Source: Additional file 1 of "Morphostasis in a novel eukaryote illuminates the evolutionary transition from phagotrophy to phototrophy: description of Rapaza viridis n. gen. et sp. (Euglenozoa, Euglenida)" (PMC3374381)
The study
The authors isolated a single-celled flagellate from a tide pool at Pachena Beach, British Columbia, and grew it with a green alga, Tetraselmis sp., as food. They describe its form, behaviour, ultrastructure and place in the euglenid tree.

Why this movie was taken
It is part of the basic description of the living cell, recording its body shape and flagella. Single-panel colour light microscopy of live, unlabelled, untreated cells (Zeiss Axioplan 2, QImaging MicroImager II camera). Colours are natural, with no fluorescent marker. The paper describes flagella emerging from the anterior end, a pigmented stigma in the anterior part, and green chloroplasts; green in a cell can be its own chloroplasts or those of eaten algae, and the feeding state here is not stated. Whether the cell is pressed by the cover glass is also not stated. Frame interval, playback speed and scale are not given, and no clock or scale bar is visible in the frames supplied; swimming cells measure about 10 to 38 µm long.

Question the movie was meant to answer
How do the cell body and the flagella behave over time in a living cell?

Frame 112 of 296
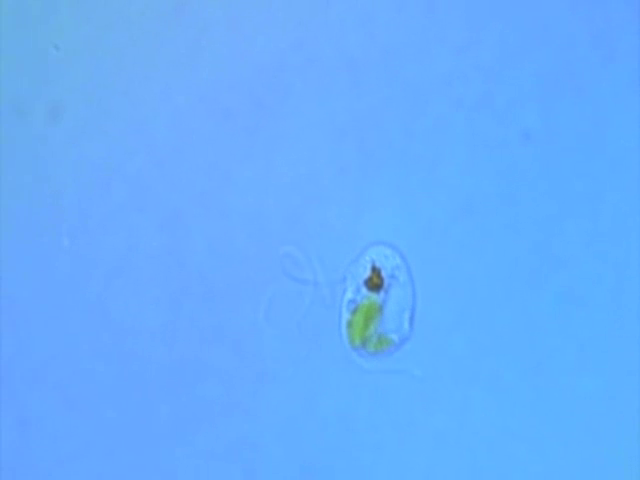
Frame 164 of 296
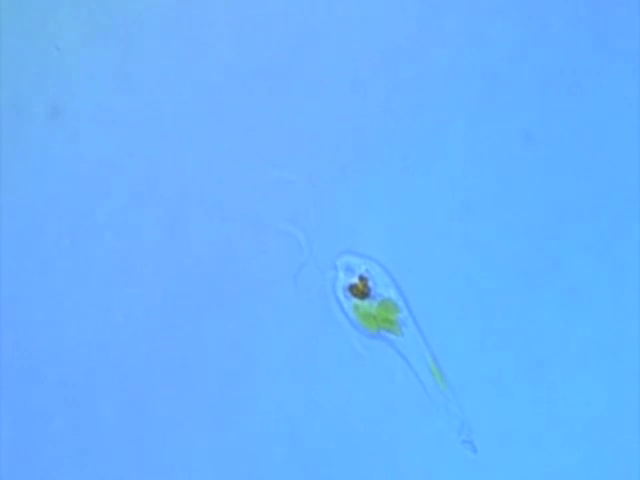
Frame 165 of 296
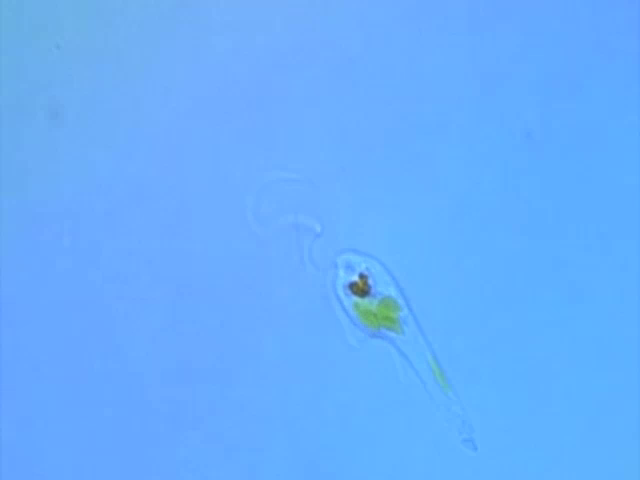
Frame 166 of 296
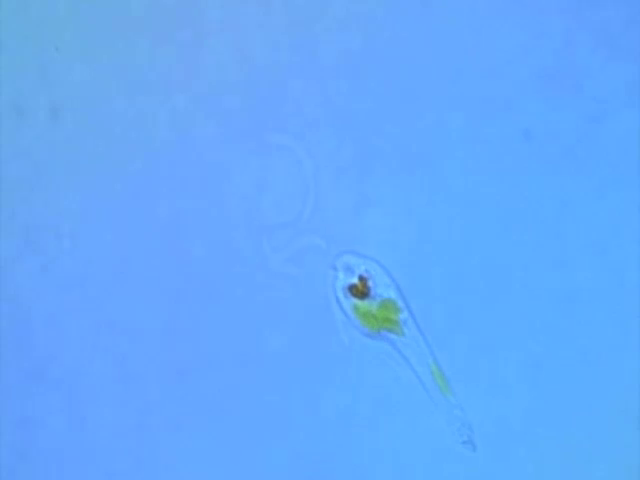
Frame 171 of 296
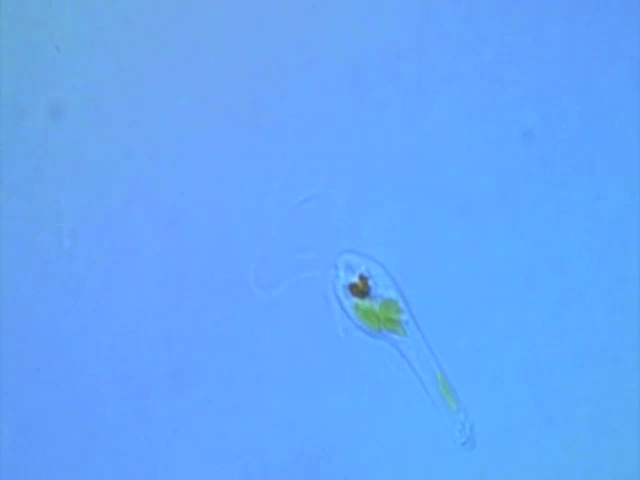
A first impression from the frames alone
The two ends hold still in turn: the front stays put during extension and the rear stays put during contraction, ratcheting the cell backward. The frames show that the flagellar base barely moves while the tail is drawn out (112-164). After an early retraction of the tip (174-186), the posterior tip stays nearly level while the anterior draws back by roughly a third of the extended length (about 194-262). At the next oval the whole cell lies further rearward. This end-by-end alternation is more specific than the net drift in the summary and resembles inchworm movement. Fixed marks on the optics do not move, but they cannot exclude stage drift or flow. Inference: drag or weak adhesion switches between the broad end and the other end, so whichever end is bulky or attached acts as the anchor. In frames 1-75 both ends converge, so the pattern is clear in only one cycle.

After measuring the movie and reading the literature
Squirming cell shifts backward; ends only partly alternate
In the one full stretch-and-shorten cycle filmed, this single-celled flagellate kept its front nearly still while the tail pushed out, then drew in first the tail and next mainly the front, and ended about two thirds of an oval body length further back; while it was feeding only the rear moved and there was no such backward shift.

What is missing comes first: no beads, one complete cycle of one cell, and only one other cell. The cause of the net shift is untested, and the paper's other movie does not show the alternation.

Rapaza viridis draws a tail out of an oval body and then shortens again. The first reader saw the front hold during extension and the rear hold during contraction. In the one complete extension (112-166) the front did hold: 21 px against 130 px for the rear. In contraction the rear was not a fixed anchor. First the rear withdrew 41 px while the front moved 1 px; later the front withdrew 74 px and the rear 30 px. Over the whole contraction the ends converged equally, 74 and 71 px. The late front bias appears in both contractions filmed (51 against 20 px in the first).

The level rear is partly a choice of landmark. The lowest part of the outline keeps its height but slides about 50 px sideways, and the next tail emerges elsewhere on the rim.

Between ovals the outline centre moved 78 px, about two thirds of an oval length. In the first 15 frames the whole cell jumped about 25 px up and down, both ends together, while dust on the optics stayed fixed. Neither end was stuck at that time, and outside motion or whole-cell thrust can shift the cell. Slow drift later is possible.

Does the bulky end move less? It did in 11 of 14 intervals; 48-60, 194-204 and 204-212 went the other way. These intervals come from one cell and are not independent. In the feeding movie the front, carrying the prey, was the stiller end in 5 of 5 lengthenings and 5 of 5 shortenings, and the centroid moved only about 17 px, forward. This fits a loaded front that resists movement, but a front held by contact also fits, and the rear of that cell is bulky too. The alternation is therefore not a general feature of Rapaza metaboly.

The best account is ordinary metaboly with unequal drag at the two ends. Movements and area fractions are seen; drag is inferred. Alternating adhesion has no support here but was not tested after frame 15.

The paper cites this movie for metaboly under cover-glass pressure or feeding. Its Figure 1A shows shapes without positions; Figures 2 and 7 show no motion. The nearest paper opened describes a front-to-rear bulge moving Eutreptiella forward; the primary hydrodynamic study could not be opened. What is left as new is small: tracked ends in Rapaza and one rearward shift of uncertain origin.

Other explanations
1) External flow, stage or cover-glass motion makes much of the net shift. For: rigid jumps of about 25 px in frames 1-15 with fixed dust, a third of the net shift. Against: smoother path after frame 20; uniform drift alone cannot make different ends slow in different phases. About 40% likely to contribute substantially.
2) Adhesion switching between ends. For: one end is slow in most phases. Against: both ends jump together in frames 1-3; the lower edge slides about 50 px. Adhesion after frame 15 is untested. Under 10% for alternating adhesion in the main movie. In S2 a front held by the prey or by contact with the glass would also fit.
3) Landmark error: the level rear is a bulge of the outline and not the pole. For: the tail re-forms elsewhere at 278 and in the earlier oval. Against: the pole still moves less than the base in late contraction. About 75% likely to account for the 'still' rear.
4) Flagellar thrust pushes or turns the cell. For: flagella beat throughout. No test separates it; about 20%.

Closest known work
PMC6283989 (EuMoBot 2018), opened in part, is the nearest paper opened: it describes euglenoid movement in Eutreptiella as a wave of expansion and contraction from anterior to posterior giving forward motion at low Reynolds number. Same: travelling bulge and locomotion by shape change. Differs: forward there, rearward here; another genus. Left as new: end-by-end tracking in Rapaza and one rearward shift of uncertain origin.
PMC3497777 (Arroyo et al. 2012): tried, not available; known only through the EuMoBot reference list, a lead, not a test.
PMC10894875 (Ebot 2024): passages opened; deforming Euglena gracilis in narrow channels, and it cites Noselli 2019 on crawling under confinement, not found in open form. Differs: no end tracking in the passages read.
PMC3374381: source paper, passages opened; reports the metaboly but not the displacement.

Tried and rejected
Automatic outline centroids were not used for the net shift because masks include flagella or lose the thin tail; one mask set was used only for coarse front/rear area fractions. An automatic pole tracker jumped off the pole and the lowest-point tracker failed on the faint tail at 144-168. First grid readings had a stretched y axis and were re-read. The rank correlation in a check is not used as a test, since intervals are not independent. My first view that S2 was untestable was wrong: it shows repeated cycles. S2 ends are vertical extremes of the outline, including halo, and not anatomical landmarks. Splicing and optical drift were rejected.

